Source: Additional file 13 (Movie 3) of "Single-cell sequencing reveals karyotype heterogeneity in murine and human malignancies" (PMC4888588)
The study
The authors use single-cell whole genome sequencing and their software AneuFinder to measure chromosome copy numbers in single cells of mouse T-cell lymphomas (T-ALL) and human B-cell leukaemias. The mouse tumours arise in T cells with a truncated Mps1, a spindle assembly checkpoint kinase, combined with p53 loss (Lck-Cre).

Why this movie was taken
Sequencing is an endpoint measurement, so the authors also filmed live divisions in a cell line derived from an endpoint mouse tumour (line 1, T302, according to the text; the caption says only "a T cell"). H2B-GFP, shown in grey, labels chromatin. Single panel with several cells; the caption does not say which one to follow. DeltaVision microscope, 100x; a related still is described as deconvolved and maximally projected, so the movie probably is too. The printed clock runs from 0 to 30 min over 31 frames, about 1 min apart if evenly spaced, although the methods state 2-min intervals. Scale bar 6 µm.

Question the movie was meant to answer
How do the labelled chromosomes behave when one of these tumour cells divides?

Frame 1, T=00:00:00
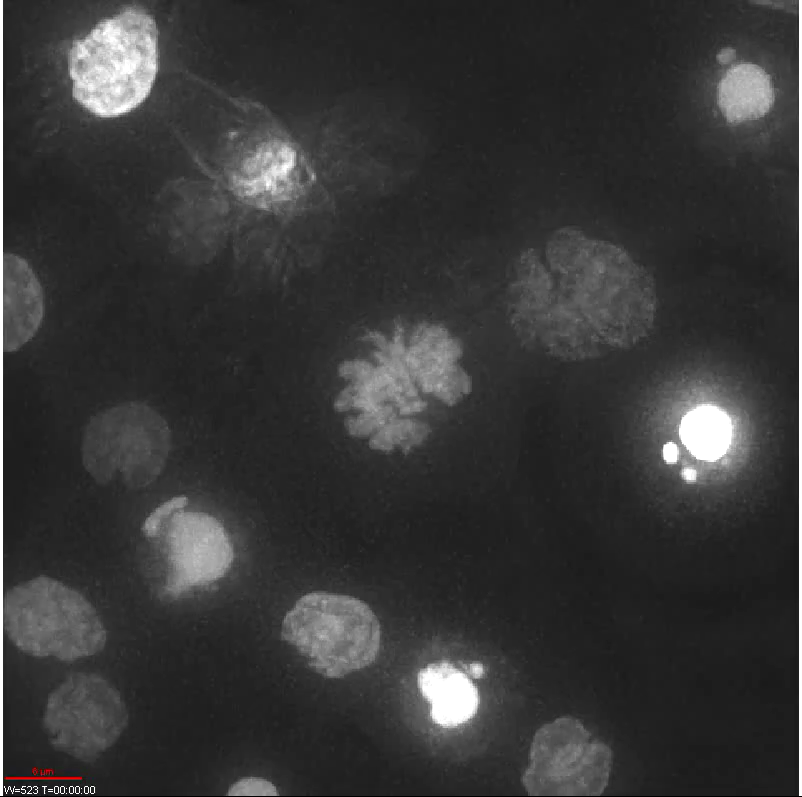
These lymphoma cells carry H2B-GFP in their nucleosomes, so the signal reports where the DNA is and how tightly it is packed; spindle, kinetochores and membranes are unlabelled. In a normal division, microtubules capture each kinetochore and chromosomes gather at the spindle equator. Mps1 at unattached kinetochores helps build the checkpoint signal that restrains APC/C, holding sister chromatids together until all are attached. Truncated Mps1 weakens that brake, and p53 loss probably lets cells with the wrong chromosome number survive. The film asks whether sisters separate cleanly here, or whether chromosomes lag, form bridges or are left behind.

The central cell is already in mitosis, most likely prometaphase: its chromatin has condensed into a rosette about 10 µm wide, with arms projecting outward and no smooth nuclear outline. A metaphase plate seen end-on could look similar in projection. Its chromosome number cannot be read from this image.

Most neighbours are in interphase, with rounded or indented nuclei; one large lobed nucleus, about 11 µm across, may hold extra DNA. Several smooth, intensely bright bodies, some with small satellites, look pyknotic, probably dying cells. The fibrous, diffuse signal near the rosette surrounds a brighter core and has faint rounded outlines, so it probably comes from a nucleus above or below the imaged depth, its blurred light textured by deconvolution; a disrupted cell is less likely.

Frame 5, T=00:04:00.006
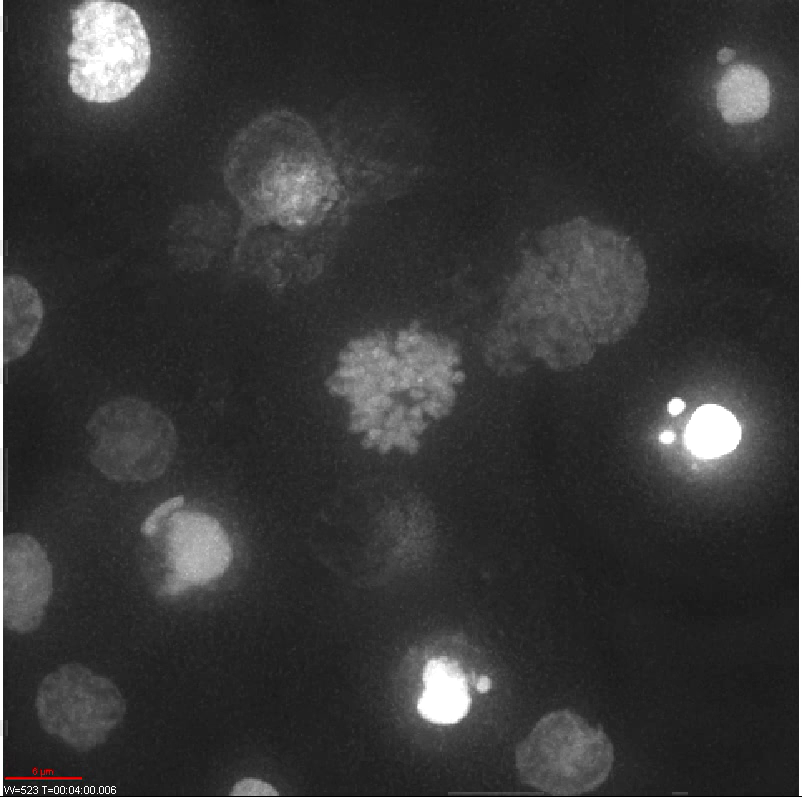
The dividing cell is still holding its sister chromatids together while its chromosomes are rearranged. The rosette keeps its width of about 10 µm, but the deep clefts of the first frame have closed, and its long arms now look like shorter, knob-like pieces around a small chromatin-poor centre. Spindle microtubules are probably shifting and reorienting chromosomes, and further condensation may contribute. In other cells, prometaphase chromosomes often form a ring around the young spindle, which this resembles, although a plate seen end-on remains possible. Anaphase has not begun, but four minutes says little about checkpoint strength.

The interphase neighbours reshape their nuclei from minute to minute. The brightest one extends a tapered lobe and then rounds up, as expected of soft nuclei in motile lymphoid cells. The nucleus below the rosette changes from lobed to round, then only a faint, diffuse patch remains nearby in the last minute. That cell probably moved out of the imaged depth, though nuclear rupture cannot be excluded.

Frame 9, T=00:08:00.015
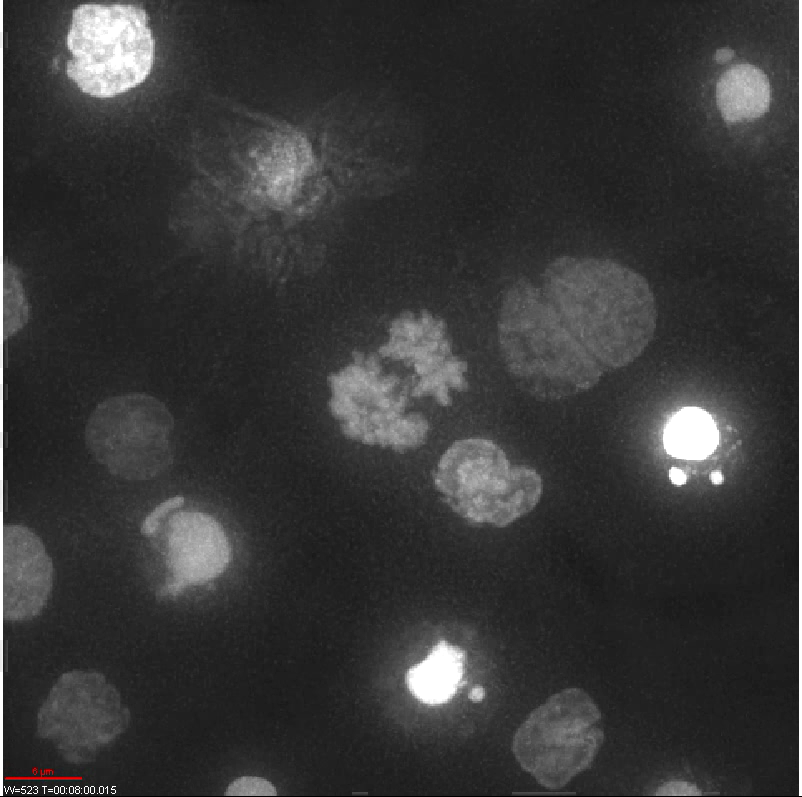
The dividing cell has most likely released its sister chromatids and entered anaphase between 5 and 6 min, when its single rosette abruptly resolves into two roughly parallel chromatin groups. If so, APC/C has activated separase, cohesin has been cut, and kinetochore microtubules are pulling the sets apart. A tumour cell in the study's lagging-chromosome movie (Additional file 11) also goes from a rosette to two facing groups within a minute, so the absence of a tight plate here is no objection. There, however, the centres move from about 5.5 to 9.5 µm apart in two minutes; here they stay about 5-5.5 µm apart from 6 to 8 min while the axis between them turns by roughly 50°. An axis tilted toward the viewer could hide separation, or bridges and poor attachments could hold the sets back. A prometaphase ring that has opened without sister separation is less likely but not excluded.

The groups look unequal from the start: one is larger and carries about 60% of the projected H2B-GFP signal. That hints at uneven segregation, although overlap near the narrow gap makes the split approximate.

The nucleus below this cell is back with an intact outline, supporting movement through depth over rupture. The large nucleus now shows a deep cleft between two lobes, so it may be folded, binucleate or two overlapping nuclei.

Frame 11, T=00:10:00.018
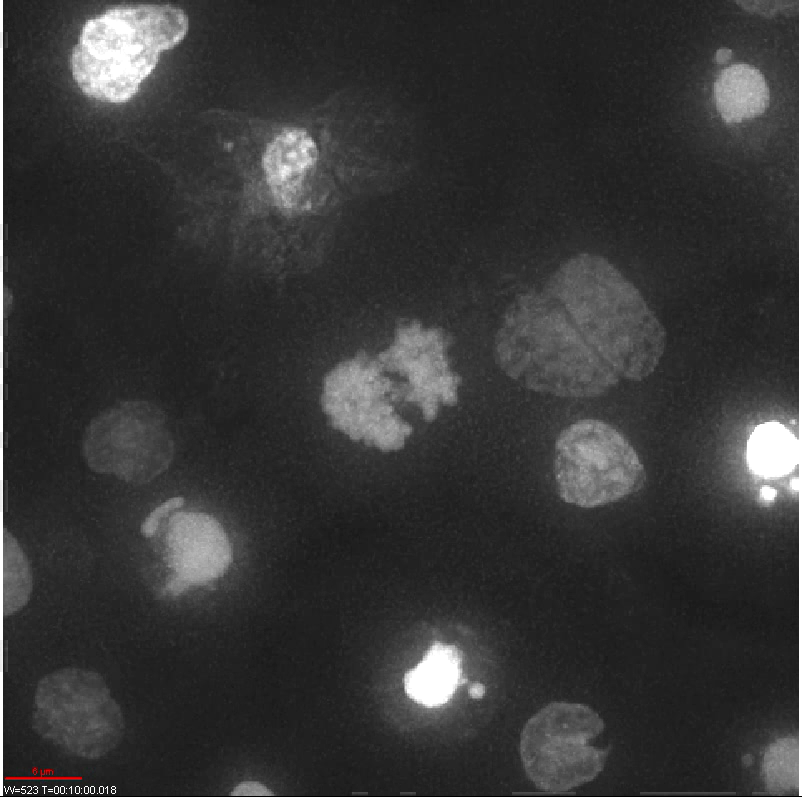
The dividing cell most likely remains in anaphase, but its two chromatin groups make no visible headway: their centres stay about 5.2 µm apart through 10 min, and chromatin still spans the narrow gap. The division in Additional file 11 had opened to about 9.5 µm within two minutes of its sets appearing, so this one is delayed or is separating out of the viewing plane. Both groups look broader along the separation axis than the slim anaphase sets of that cell, about 5-6 µm against 4 µm. A tilted axis would give this, but so would poorly gathered chromosomes. Bridges or chromosomes attached to both poles could also hold the sets together. A prometaphase ring opened into a horseshoe, with cohesin still intact, remains a weaker alternative. The larger group still holds a little over half of the signal, about 56-58%, but the overlap makes this a poor measure of segregation at this point.

The lobed neighbour rounds its nucleus as it travels about 9 µm away, consistent with amoeboid T-cell migration. A pyknotic body shifts the same way with its satellites, probably carried or pushed passively.

Within the fibrous patch, a compact, spotted nucleus abruptly becomes distinct at 10 min, probably as it moves into the imaged depth; chromatin condensation there is less likely.

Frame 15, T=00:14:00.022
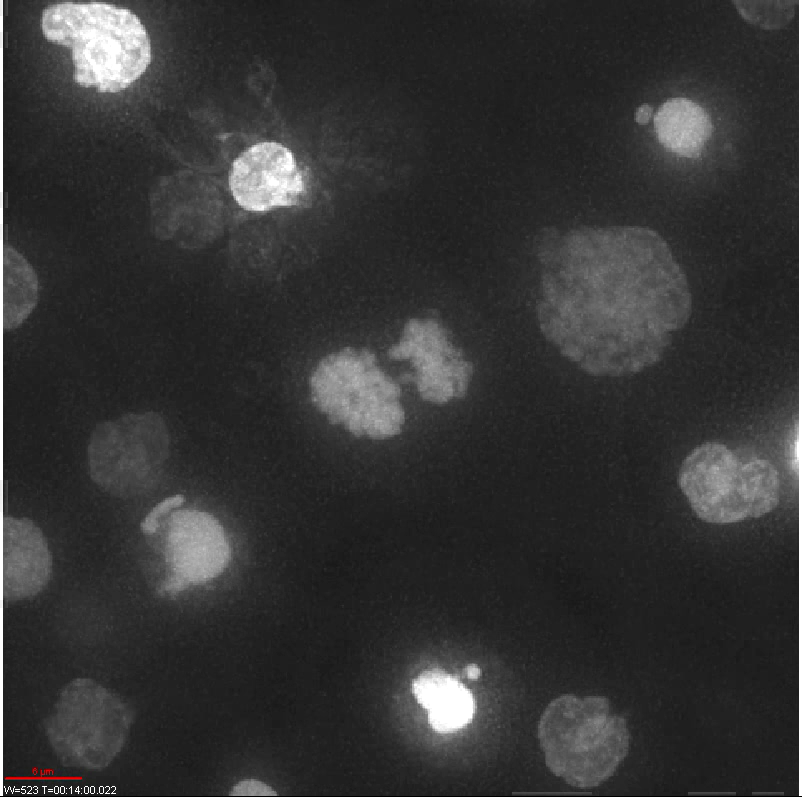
The dividing cell's anaphase becomes unmistakable as its sister chromatid sets finally part. The two chromatin groups stay joined across a narrow gap through 13 min, their centres still about 5.2 µm apart, then open to about 6.2 µm by 14 min as two roughly parallel, elongated masses. Microtubules are pulling the sets apart, and the onset is abrupt rather than gradual, as though something restraining them had given way or a tilted spindle had turned into view. A short chromatin arm projects from the smaller group, and a faint link crosses the gap. These could be lagging chromosomes or a bridge resisting separation, which would fit the long pause, but overlapping arms in projection could look the same. With the sets now nearly clear of each other, the larger holds about 63% of their combined H2B-GFP signal. Uneven segregation is therefore suggested, though projection does not measure DNA directly.

The large neighbour loses its cleft by 13 min and forms one broad outline. A fold could have opened, but two nuclei sliding over one another would merge in the same way. The migrating nucleus pinches, rounds and becomes bilobed again, showing reversible deformation. The nucleus in the fibrous patch stretches, then rounds up and brightens, consistent with a motile cell coming into the imaged depth rather than progressive condensation.

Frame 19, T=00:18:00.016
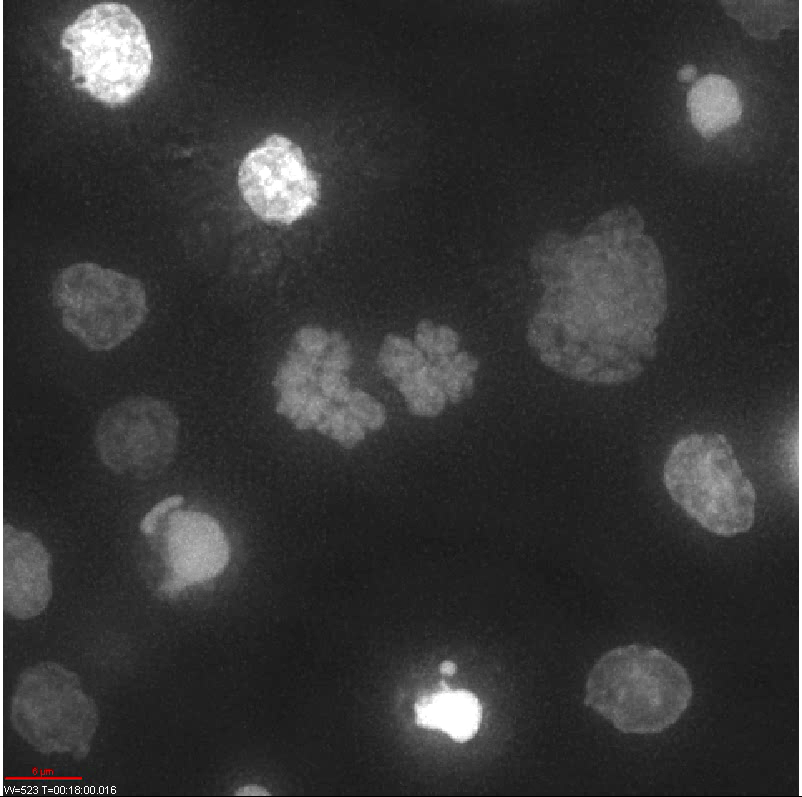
The dividing cell has separated its sister chromatids and now seems to be passing from anaphase into telophase. Its two chromatin sets spring apart quickly at first, from about 6.2 to 7.6 µm between centres in the minute after 14 min, then slow and level off at 8-8.5 µm by 17-18 min. That early speed is within the usual range of active anaphase, so what is unusual is the earlier pause rather than the movement itself. The short arm and faint link seen at 14 min no longer span the gap by 15 min. If they were lagging chromatin or a bridge, it has been resolved or drawn into a set, with no visible fragment left between them.

Both sets broaden into clusters of rounded lobes, probably because chromosomes are starting to decondense and membranes are re-forming around them, though tilting could also expose a rosette of arms. One set stays larger and holds a steady 61-62% of the H2B-GFP signal, whereas the two sets in Additional file 11 stay close to half each. Unequal segregation now looks likely, although depth or projection could bias the comparison.

The migrating interphase nucleus loses its two lobes and becomes oval, while the large nucleus bulges and indents again, showing continued nuclear deformation.

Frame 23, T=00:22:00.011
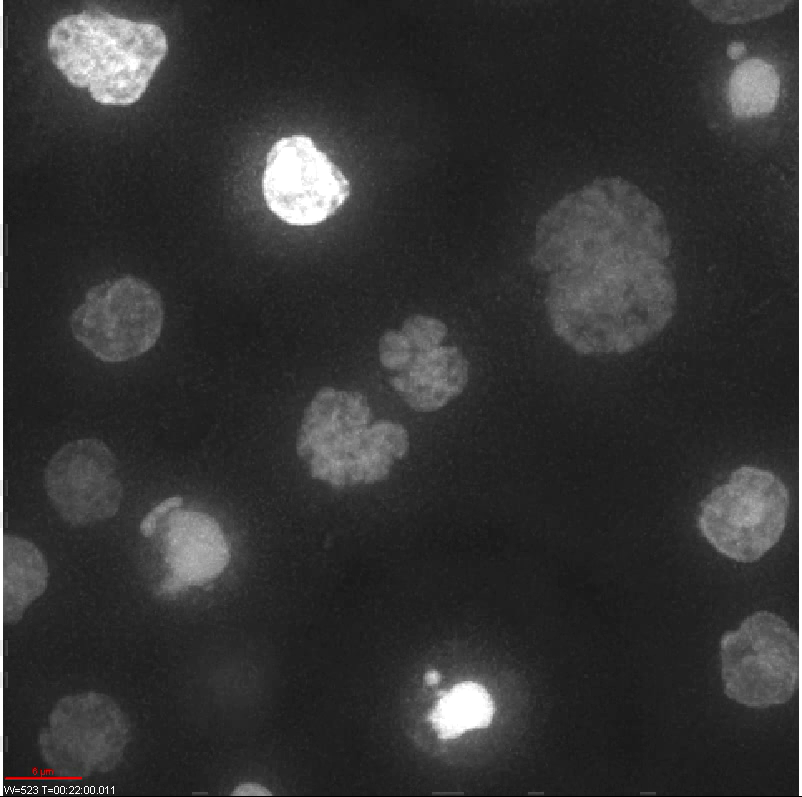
The dividing cell is progressing through telophase, as its two chromatin sets stop separating and begin to rebuild nuclei. Their centres stay about 8-8.5 µm apart while the axis between them swings by roughly 35°, perhaps as the spindle or the daughter cells turn. The knobs within each set merge into fewer, smoother lobes, so chromosomes are probably decondensing as nuclear membranes re-form, though neither is labelled directly. Clefts remain, and the smaller set keeps distinct rounded lobes. Chromosomes there may be enclosed unevenly, but ordinary early daughter nuclei can also be lobed. No bridge or stray fragment is visible. The larger set still holds 61-62% of the H2B-GFP signal even as the pair turns, which favours a real difference in chromatin content over a chance effect of viewing angle.

The large neighbour again shows two rounded lobes with a waist, as two overlapping nuclei or one folded nucleus would. The fibrous haze vanishes as its nucleus becomes intense and smooth-edged, confirming that the haze was mostly out-of-focus light, textured by processing, rather than a disrupted cell.

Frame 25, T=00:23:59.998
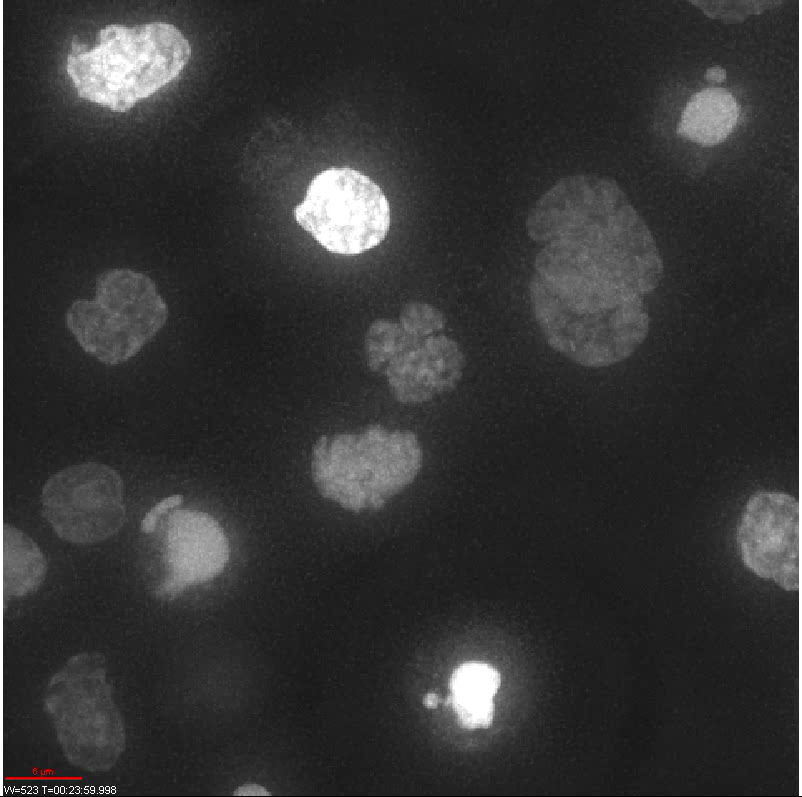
The daughter nuclei move apart again after a pause as the dividing cell proceeds through telophase. Their centres go from about 8 to 9.5 µm apart as the axis between them turns by another 20° or so. Spindle elongation or daughter cells pulling apart during cytokinesis could drive this, but neither spindle nor membrane is labelled. No bridge or fragment is visible in the widening gap.

The larger set closes its cleft and becomes a compact mass with short knobs facing its sister, probably trailing chromosome arms. The smaller set spreads into a few lobes separated by dark clefts, so its nucleus may be forming unevenly. The two now cover more similar areas, about 44 and 38 µm², but this reflects compaction of the larger one: it brightens as it shrinks and still holds about 63% of the combined H2B-GFP signal. The case for unequal segregation is therefore not weakened.

The large neighbour gains deep indentations on both sides, leaving folded and multiple nuclei unresolved. The bright nucleus that emerged from the fibrous patch travels about 4 µm while its tapered tip shifts from its leading to its trailing side, consistent with squeezing during migration.

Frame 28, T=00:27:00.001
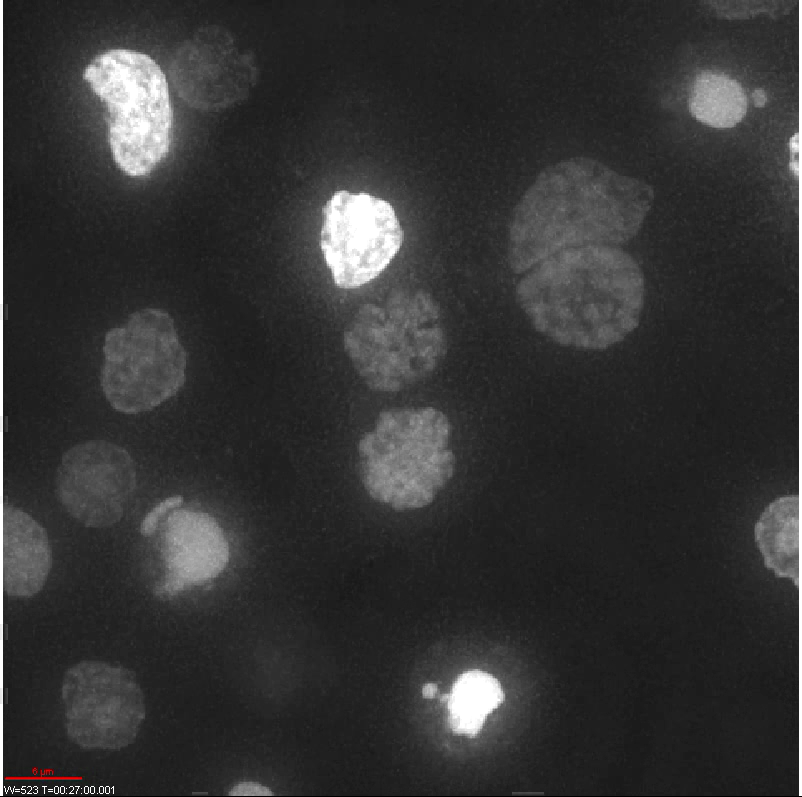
The daughter nuclei are taking shape as the cell moves through late telophase. Their centres hold at about 9.5 µm while the axis between them turns by another 25-30°, so the daughters are probably rotating together rather than being driven further apart. The less bright set keeps its separate lobes until 26 min, then by 27 min forms a broad, rounded nucleus with dark clefts, probably as chromosomes loosen and the nuclear envelope seals around them. Lasting uneven enclosure now looks less likely. Its sister rounds up but stays brighter and knobbly. The two are now similarly wide, about 7.5-8 µm, yet the brighter one still holds 62-63% of the combined H2B-GFP signal. Tighter packing alone would raise brightness by shrinking the area, so equal width with unequal brightness points to more chromatin in that daughter, unless it is simply thicker in depth. No bridge, fragment or micronucleus is visible.

The large neighbour first becomes one broad outline, then at 27 min shows two rounded bodies divided by a sharp, curved boundary. This favours two nuclei, in one cell or two, although a deep fold remains possible. The bright migrating nucleus has meanwhile come up close beside the less bright daughter, with no obvious effect on it.

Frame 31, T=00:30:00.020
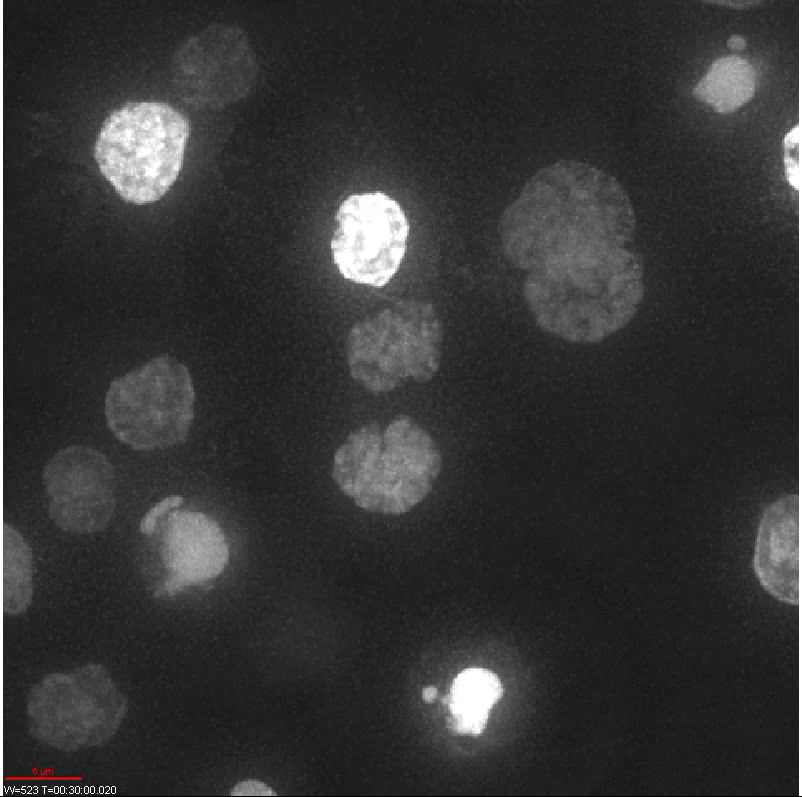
The dividing cell is ending the movie as two daughter nuclei that are returning to an interphase-like state, though still coarser in texture than their neighbours. The nuclei stay about 9-9.5 µm apart. The brighter one loses most of its knobs and rounds out to nearly 8 µm, as expected when condensed chromosomes loosen inside a re-forming envelope. It dims a little at 28-29 min but is as bright again at 30 min, and it holds 60-62% of the combined H2B-GFP signal throughout. The difference between the daughters therefore survives decondensation, as expected if this one received more chromatin, though focus and nuclear thickness could contribute. A cleft facing its sister deepens at 30 min and may be a nuclear fold or incompletely merged lobes. No bridge, stray fragment or micronucleus is visible, so any trailing chromatin left no lasting trace; chromosomes that went to the wrong daughter would have been absorbed into its nucleus.

The large neighbour's boundary vanishes, returns and blurs again while two rounded bodies persist, consistent with two nuclei shifting over one another, though a fold remains possible. The bright nucleus farther from the daughters moves about 3-4 µm and rounds up from a bean shape, showing continued migration.

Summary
When sister chromatids lose cohesion, spindle microtubules draw them into two sets, and new nuclei form as the chromatin loosens. Normally the checkpoint, which needs Mps1, delays this step until every kinetochore is attached. H2B-GFP shows only the chromatin, so cohesin loss, attachment and envelope re-formation are inferred.

One lymphoma cell starts in mitosis, probably prometaphase, as a condensed rosette (0 min). Its chromatin splits into two groups between 5 and 6 min, most likely anaphase onset, but their centres stay about 5-5.5 µm apart until 13 min. They then part abruptly, from about 5 to 7.6 µm between 13 and 15 min, and level off at 8-8.5 µm by 17-18 min. The sets become lobed, move to about 9.5 µm apart by 24 min, and loosen into two coarse nuclei by 30 min. One set is larger from the start and keeps about 60% of the signal to the end. Meanwhile, interphase neighbours travel and reversibly deform their nuclei, while the pyknotic bodies keep their compact form.

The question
The tumour cell divides its chromosomes into two sets and rebuilds two daughter nuclei (18, 24 and 30 min), but the split looks unequal. Once the sets are clear of each other, one holds 60-63% of their combined H2B-GFP signal from 14 to 30 min. This persists as the pair turns by about 70° and as both nuclei decondense to similar widths. In the division shown in Additional file 11, measured in a comparable way, the sets stay near 50-53%. Missegregation is therefore likely, though not proven: the image appears to be a projection, so depth, thickness and focus can bias the signal. A short arm and faint link lie in the gap at 14 min, suggesting lagging chromatin, a bridge or overlapping arms. By 15 min nothing visible spans the gap, and no micronucleus is seen at 30 min. Single chromosomes cannot be counted, and one division cannot give an error rate or test the role of Mps1.

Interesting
1. The two chromatin groups pause before separating (6-13 min), whereas the cell in Additional file 11 reaches about 9.5 µm within two minutes of its sets appearing. Sisters might be held by tangled DNA or faulty attachments, or the spindle may be tilted toward the viewer; an opened prometaphase ring is less likely. The pause in projection is clear, its cause uncertain. Faster 3D imaging with kinetochore, tubulin and securin or cyclin B reporters would distinguish these, with Mps1-intact cells as controls.

2. The large neighbour repeatedly resolves into two rounded bodies with a sharp boundary (8, 27 and 29 min). It could be a binucleate cell after failed cytokinesis, two overlapping cells or one folded nucleus. I moderately favour two nuclei: in Additional file 14, a cell described as undergoing tetraploidisation has two nuclei that merge into one outline and part again in the same way. A membrane marker, z-sections and single-cell sequencing would tell, and also measure its DNA.

3. The daughter nuclei differ in signal and rebuild out of step: at 24 min one is loosely lobed, the other compact, knobbly and brighter. Chromosome content may affect how a nucleus assembles, or the two may simply decondense at different times. The unequal signal outlasts the difference in shape, which favours unequal content. Lamin and nuclear-import reporters, followed by sequencing both daughters, would test this.

